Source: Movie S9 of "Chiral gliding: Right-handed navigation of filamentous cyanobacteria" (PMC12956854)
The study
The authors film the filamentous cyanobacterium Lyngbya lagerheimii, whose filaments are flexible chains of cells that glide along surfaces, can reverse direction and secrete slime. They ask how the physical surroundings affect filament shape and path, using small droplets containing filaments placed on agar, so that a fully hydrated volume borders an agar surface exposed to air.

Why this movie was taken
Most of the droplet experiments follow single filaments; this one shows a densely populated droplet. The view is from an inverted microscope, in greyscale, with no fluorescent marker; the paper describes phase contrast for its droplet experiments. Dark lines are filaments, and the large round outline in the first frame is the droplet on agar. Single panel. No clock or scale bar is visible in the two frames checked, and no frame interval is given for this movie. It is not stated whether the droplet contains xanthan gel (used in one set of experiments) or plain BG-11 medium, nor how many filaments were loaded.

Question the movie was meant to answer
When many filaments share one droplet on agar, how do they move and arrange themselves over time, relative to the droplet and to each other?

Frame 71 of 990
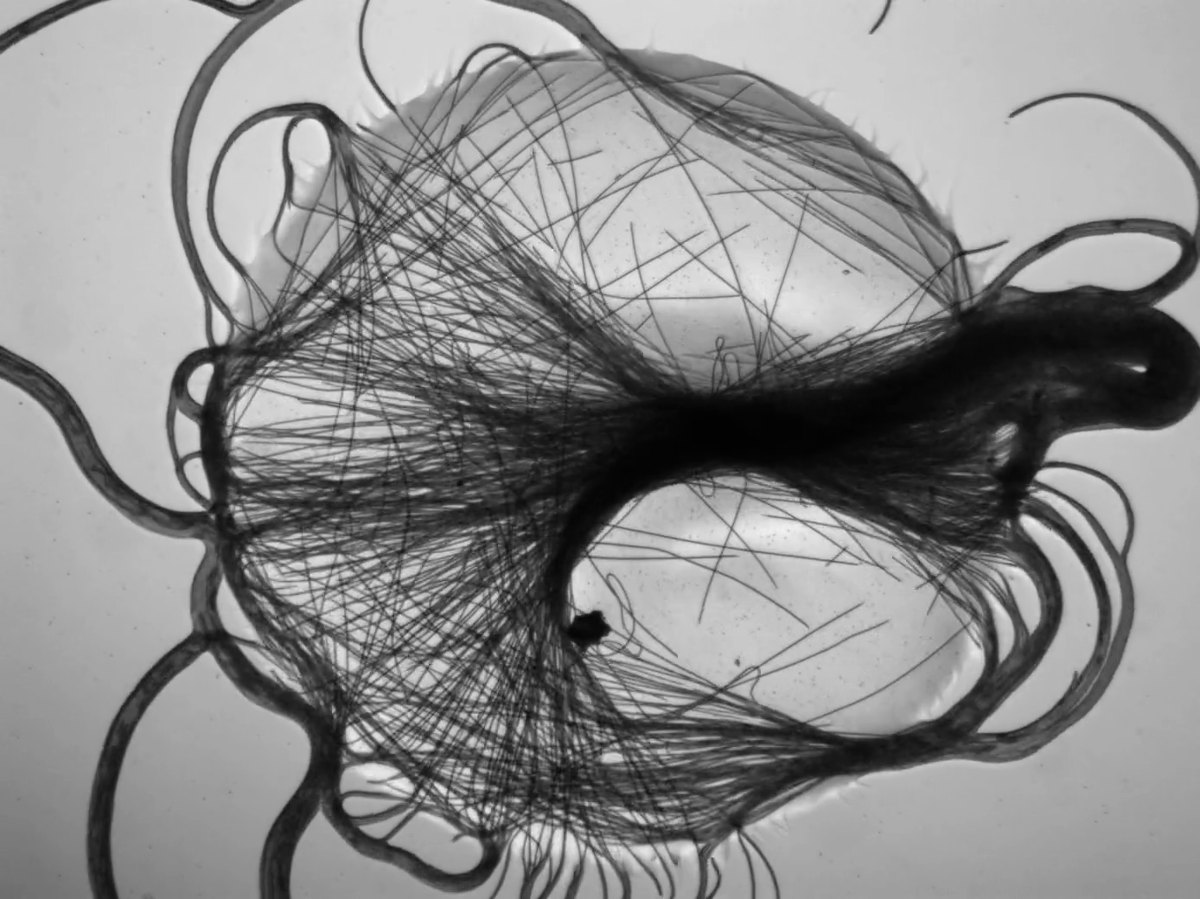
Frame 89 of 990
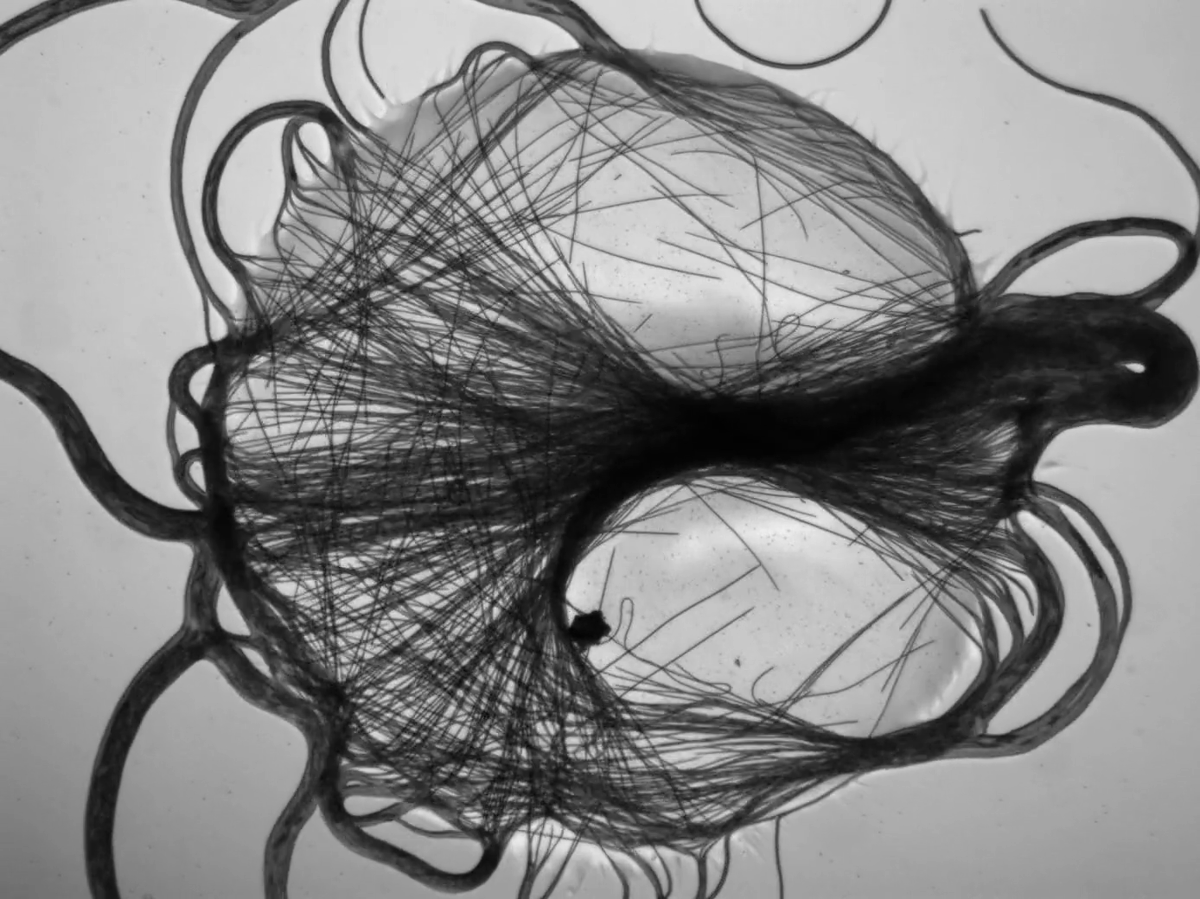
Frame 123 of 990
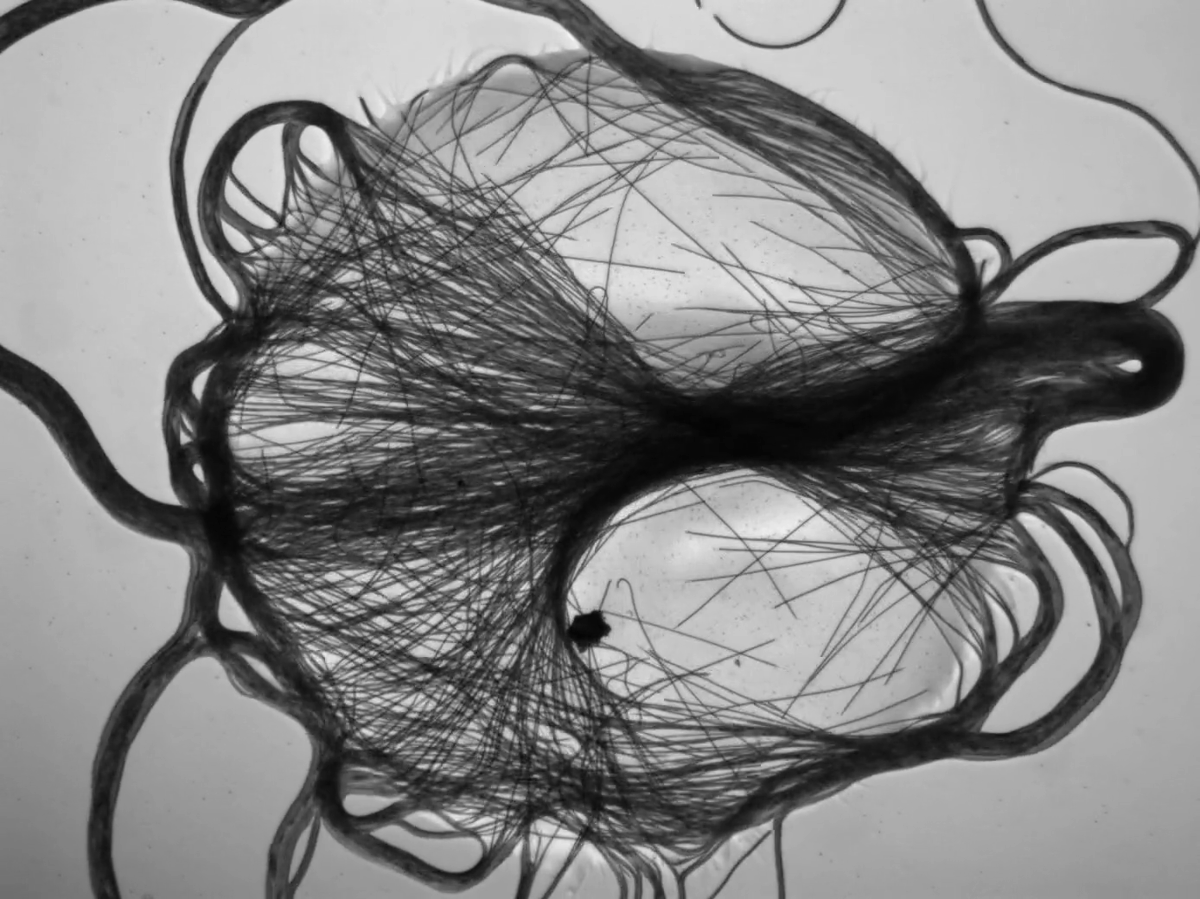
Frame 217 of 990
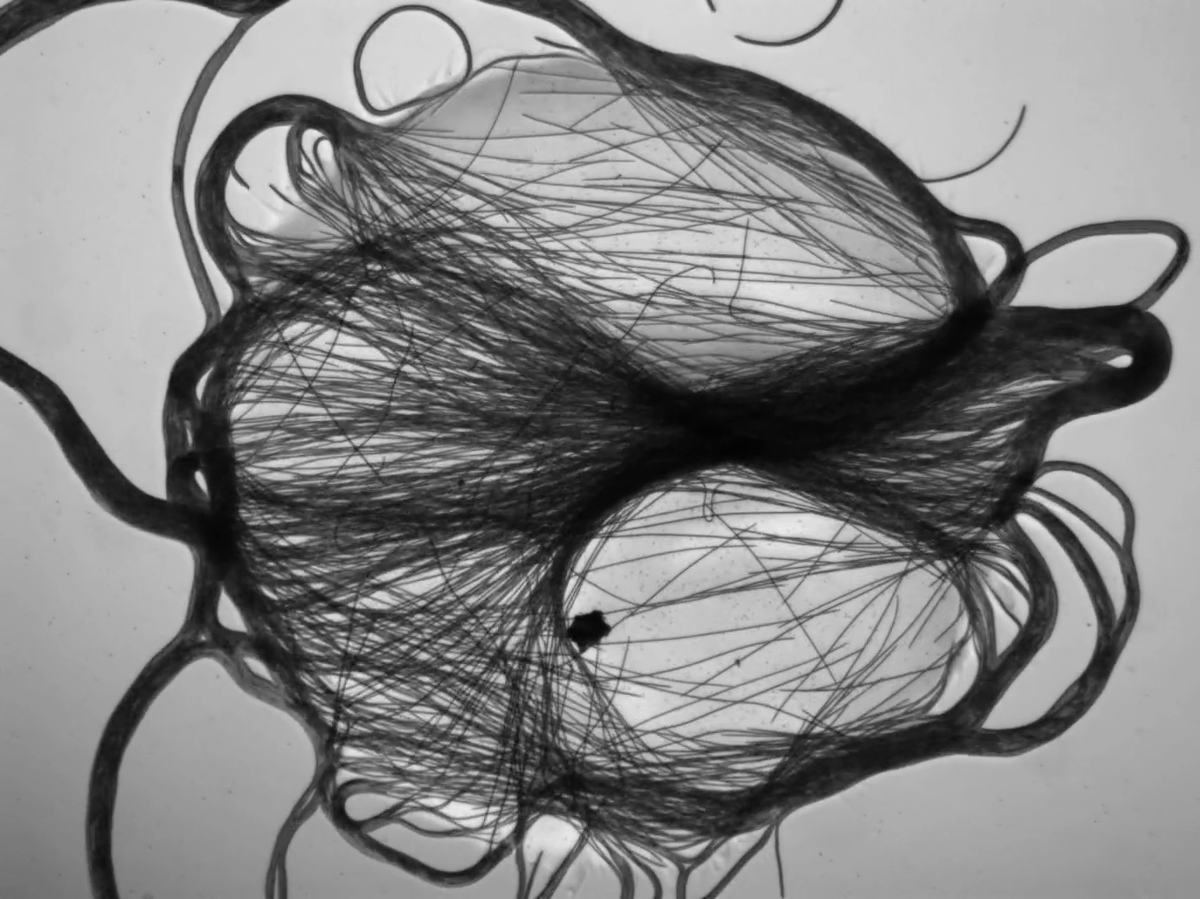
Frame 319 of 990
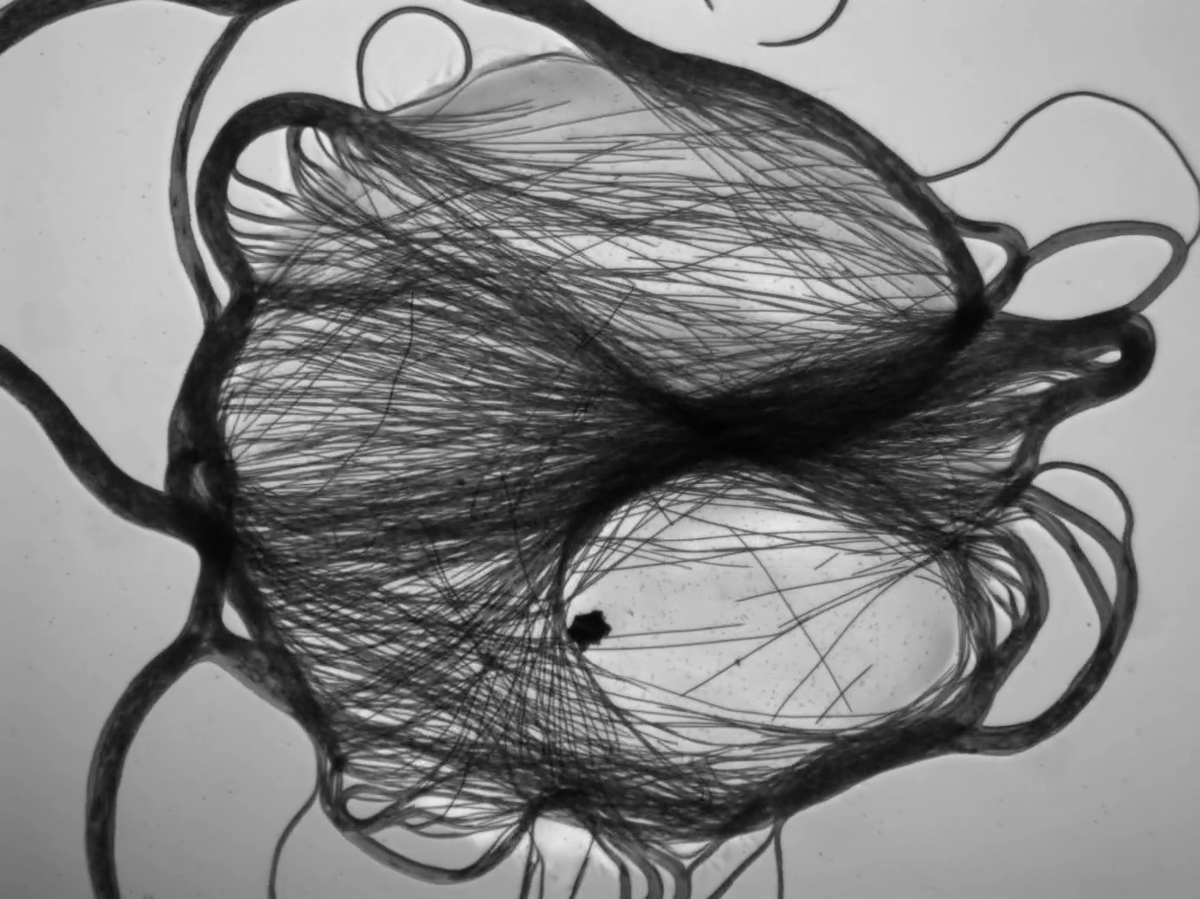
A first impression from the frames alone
The droplet rim may become harder to cross: early single filaments leave, later many tips show only as short bristles. Seen: by frame 17 individual filaments leave the droplet alone at many points and glide onto bare agar. From about frame 57, parts of the same rim carry rows of very short protruding tips. Similar bristles are visible around frames 113-142, 593 and 706-734, and few of them appear to become long arcs. Inference: exit may be a threshold event that depends on meniscus height, film thickness, the length already pushing behind the tip, or help from neighbours. A barrier that rises as the droplet loses water, or that needs several filaments together, would help explain why the crowd stops spreading although single filaments still glide well. The notes treat the edge as weakly resisting throughout.

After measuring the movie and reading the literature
Rim bristles are footprints, not stalled filaments
Nearly all the short bristles on the droplet edge are faint, motionless marks left where filaments had already crossed, rather than filaments failing to get out; single exits do become rarer later, while the crowd near the edge turns to run along it.

Tests that could not be made come first. No slime stain, fixed-humidity run or filament-by-filament tracking exists here, so neither what the marks are made of nor exit probability at a fixed arrival angle is measured.

The first reader saw filaments leave singly at first, later rows of short tips on the rim, and proposed that the rim becomes harder to cross. The early exits and the marks are real. The marks are not, in general, tips.

They are pale streaks just outside the rim, beginning at about frames 25-41. The unwrapped rim shows the order of events: a dark filament crosses, leaves, and a pale line stays at that angle. In the upper sector at frames 55-149, 16 of 16 distinct marks had an earlier crossing at their angle, against 41-53% of free rim positions. At 13 clean sites contrast rose only after the filament left. In sparse Movie S2, 17 of 21 crossing sites gained a mark, against 1.4% of control placements. Soft-agar Movie S5, where filaments are reported unable to leave, has 6 detections against 24 in S2. That is fewer, not none.

Some evidence is weaker or contrary. Four S2 sites gained almost nothing. On the lower rim 13 of 15 marks had an earlier crossing, but so did 64-85% of free positions; at frames 585-601 one of six marks had none. One real short tip stood out at 253 degrees at frames 29-41, then withdrew. The claim is therefore firm only for the upper rim before frame 150. Later marks near 247, 249.5 and 260.6 degrees sit where earlier ones did.

Slime traces on agar are reported in the paper, so wetted slime is the likely material, by inference. Such marks record past exits, the opposite of stalls.

Single exits do fall, from 4.4 to 0.2 new crossings per 10 frames by frames 100-200. Meanwhile filaments inside the upper rim turn from mostly radial (0.77) to mostly rim-parallel (0.17), and a bundle fills the right rim. A crude arrival score also falls, 9 of 13 to 2 of 10, which favours a barrier if taken alone, but most late failures viewed run along the rim, and filaments already bend back inside at frames 19-27. Rerouting is my preferred cause, untested; a rising barrier is not excluded.

Exit in bundles that curve back is in the supplement and Fig. S3. Rim-parallel accumulation without a wall is known in Oscillatoria. What remains new is small: the visible foot of each trace, and an unproven hint that exits reuse old crossing points. The finding as stated should be dropped.

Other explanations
1. Rising exit barrier: about 0.15 as main cause of fewer exits; untested at fixed angle, supply and humidity. For: automatic scoring of narrow arrivals gives exit 9/13 (frames 1-25), 4/5 (26-50), 2/13 (51-100), 2/10 (101-199); at a stricter threshold 7/9, 3/4, 1/5, 3/11. Against: of 8 no-exit cases viewed, the 2 early ones (frames 19-27) already bend back at the rim, and most of the 6 late ones run along the rim or in bundles, so the score mixes angle with failure. Rim shading, a poor proxy for meniscus shape, stays 0.65-0.67 at frames 13-73, then falls to 0.59 by 143, confounded by filaments.
2. Marks are live stalled tips: 0.03 in general. One real short tip exists (253 deg, frames 29-41), before the claimed window and temporary.
3. Sides of filaments running along the rim: <0.03. Marks lie outside the rim and precede the rim bundle.
4. Compression artefact: <0.03. Present in S2, absent before each clean crossing.
5. Fewer outward tips available: plausible contributor; outward crossings also fall 10, 7, 4, 3 per quarter in sparse S2.
6. Help from neighbours: untested; early singles cross alone.

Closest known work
PMC12956854 (source, opened): nearest. Same slime traces, trace following and bundle recirculation; left over is only the visible rim foot of each trace and the exit count.
PMC4284469 (Phormidium on agar, opened in passages): a sheath, once formed, guides repeated movement; no droplet edge.
PMC11499643 (Oscillatoria in a lit disc, opened in passages): filaments accumulate at and align tangentially with a boundary with no physical barrier; light edge and 10-20 h rather than a water edge.
PMC11178357 (self-buckling): seen in search results, not opened.

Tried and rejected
Automatic exit scoring: falls with time, but mixes arrival angle with failure, so not used as exit probability. Rim shading: no useful trend. Onset counts after frame 200: contaminated. Late-frame and lower-rim prior-crossing tests: control rate 64-85%, too high to discriminate. Frame interval not measured. The filament contrast of 21 printed in a check is invalid, as wide bundles drag down the local background. Could not be run: fixed humidity or volume, slime stain, per-filament tracking in the crowd. Five searches found no paper on rim feet.

